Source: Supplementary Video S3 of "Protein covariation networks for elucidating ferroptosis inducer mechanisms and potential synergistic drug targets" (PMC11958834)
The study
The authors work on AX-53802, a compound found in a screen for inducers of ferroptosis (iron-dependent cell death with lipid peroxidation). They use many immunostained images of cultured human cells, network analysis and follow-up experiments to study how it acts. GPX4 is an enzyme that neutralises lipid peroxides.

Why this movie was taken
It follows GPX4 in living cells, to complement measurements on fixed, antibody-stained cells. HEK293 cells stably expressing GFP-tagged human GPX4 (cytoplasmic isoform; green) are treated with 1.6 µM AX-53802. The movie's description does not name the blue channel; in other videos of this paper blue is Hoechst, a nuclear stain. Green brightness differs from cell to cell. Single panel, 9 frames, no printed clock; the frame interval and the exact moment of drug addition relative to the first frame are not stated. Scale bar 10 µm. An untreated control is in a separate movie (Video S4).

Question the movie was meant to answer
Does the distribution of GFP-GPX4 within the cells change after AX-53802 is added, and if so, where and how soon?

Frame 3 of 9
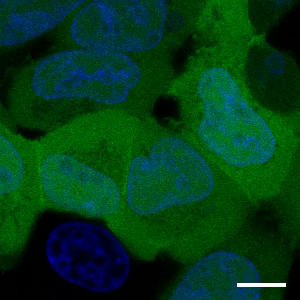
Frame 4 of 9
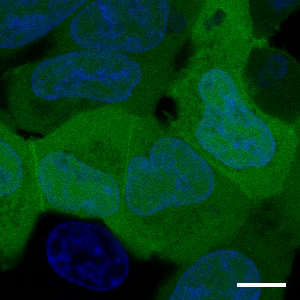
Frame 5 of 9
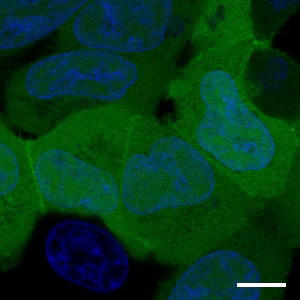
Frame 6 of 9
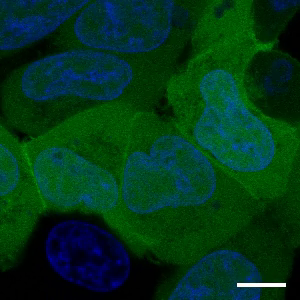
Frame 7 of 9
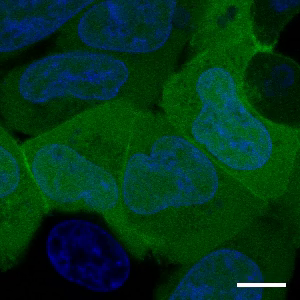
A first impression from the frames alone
Free-edge rim appears in a dim cell but not in bright ones, as if membrane sites for GPX4 are limited. Seen: the rounded cell's free edge goes from no brighter than its cytoplasm to roughly 1.5-1.9 times as bright by the late frames, while the bright cells' free edges gain no clear rim. Inference: if only a limited number of membrane sites can hold GFP-GPX4, the bound fraction shows best where little soluble enzyme hides it. A difference in cell state (rounded versus spread) or a thin sheet from the bright neighbour could give the same picture. If the sites do saturate, scoring translocation in high expressers would understate it.

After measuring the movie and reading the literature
Green GPX4 rim on two dim rounded cells
After the drug, GFP-GPX4 brightens the free edge of two dim rounded cells that flank a bright neighbour's bridge, but an equally sharp free edge of another, less dim cell and of a bright cell shows no rim, so a limited number of membrane sites is not supported.

Covalent inhibitors drive the mostly soluble enzyme GPX4 to the plasma membrane; the source paper reports this and shows it in GFP-GPX4 cells. The first reader saw a rim on a dim rounded cell but not on bright cells, and proposed that membrane sites are limited.

The test that matters came out against that idea. If every membrane offered a fixed number of sites, the rim signal measured on the dim rounded cell should also appear on any sharp free edge. Two such edges face the slit at the left of the field. On the bright side, fixed rim signal predicts 1.18-1.32 times the interior; I measured 0.97-1.03 in frames 5-9. On the dim side it predicts 1.27-1.52; I measured 0.93-1.05. So 2 of 2 sharp edges away from the rimmed cells have no rim, one of them on a dim cell. The same result removes my own earlier reading that blurred edges explain everything, although blur can hide a fixed-size rim at the long oval and left edges.

The rim itself is real. In the dim rounded cell it rises from 1.02 in frame 1 to 1.57 in frame 5 and 1.92 in frame 8; in the dim rounded cell above, from 0.99 to 1.50. It starts at frame 4, not 3. The untreated movie shows no sustained free-edge rim, though one bright/dim boundary there drifts up to 1.09.

What distinguishes the two rimmed cells is not settled. Both flank the same bright bridge; the ratio is higher beside it than further along (1.63 against 1.32, frame 5), and late values rest on about ten contour points. The lower cell also loses 48% of its interior green, against 23-28% elsewhere. They are also the dimmest cells scored, so very low expression, local shape and a thin sheet of the neighbour are confounded.

Bright cells do recruit GPX4: 2 of 3 contacts gain signal, the third is flat. A rim strictly proportional to expression is disfavoured at the oval and left cells (predicted 1.17-1.29, observed 0.93-0.96), which leaves some room for a limit. Limited selenocysteine-containing protein or slow drug modification could do this as well; none was tested.

The paper reports translocation but, in what I read, not its dependence on expression; Fig. 4C shows bright filled cells, undiscussed. For PIP2-binding reporters in HEK293 cells, the ratio did not depend on expression.

Verdict: real local rim in 2 cells, part of translocation already reported; the bright-versus-dim rule fails on a third dim cell, and limited sites are not supported. One treated movie is all there is.

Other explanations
(a) Limited membrane sites. For: a rim proportional to green is not seen at bright edges (predicted 1.17-1.29, observed 0.93-0.96, oval and left), and rim amplitude in the dim cell (22-28) is not smaller than at contacts of cells about 3 times brighter. Against: a fixed number of sites per membrane should still show at 2 of 2 sharp slit edges (predicted 1.2-1.5) and does not; bright contacts keep rising to frame 8. About 7%.
(b) Limited drug-competent protein in high expressers: the construct uses a selenocysteine UGA with its SECIS and N-terminal GFP; recoding falls with synthesis. Untested; the dim oval cell's rimless edge also weighs against it. About 7%.
(c) Slower fractional drug modification in cells with more target. Untested. About 6%.
(d) Edge geometry alone (my earlier reading): it can hide a rim at the oval and left long edges (predicted 0.93-1.00 with fixed flux) but fails at the slit. About 10%.
(e) Bleaching or display saturation alone: about 10% with any unrecognised imaging cause; absolute excess rises and cells are unsaturated.

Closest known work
Nearest: PMC11958834 (source, opened) already shows the GFP-GPX4 membrane outline after AX-53802. What is left as new is only cell-to-cell unevenness of free-edge rims in one movie, without an established cause.
PMC2755470 (opened): PIP2-binding GFP reporters in HEK293 cells; PM/cytosol ratio did not depend significantly on expression. Same test idea, different proteins.
PMC5323020 (opened): selenocysteine recoding declines as selenoprotein synthesis rises; supports a rival only.
PMC11267533 (opened): GPX4 as peripheral membrane protein with a cationic footprint, in vitro.
PMC13232622 (opened): commentary on fin-loop and PRDX6-directed membrane recruitment; primary papers not opened.

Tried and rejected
First-draft claim that edge sharpness sorts rims: rejected by the slit edges and weakened because a rim itself shortens the measured edge width. A mixed-window slit measurement ('lower-left slit edge') pooled both sides; separated in a check. The 'bridge_gap' window mixed bridge and cell edge. Step-plus-Gaussian fits are degenerate at blurred edges. The lower-right injection row was contaminated by the scale bar and dropped; later frames of that edge were too few in a check, so its late value rests on a check (0.87-0.96), whose window may also touch the bar. A script failed in a check and was redone in a check. The first-reader 'frame 3' onset was not upheld. Fig. 4C not quantified. Searches found no study of expression dependence of GPX4 recruitment.

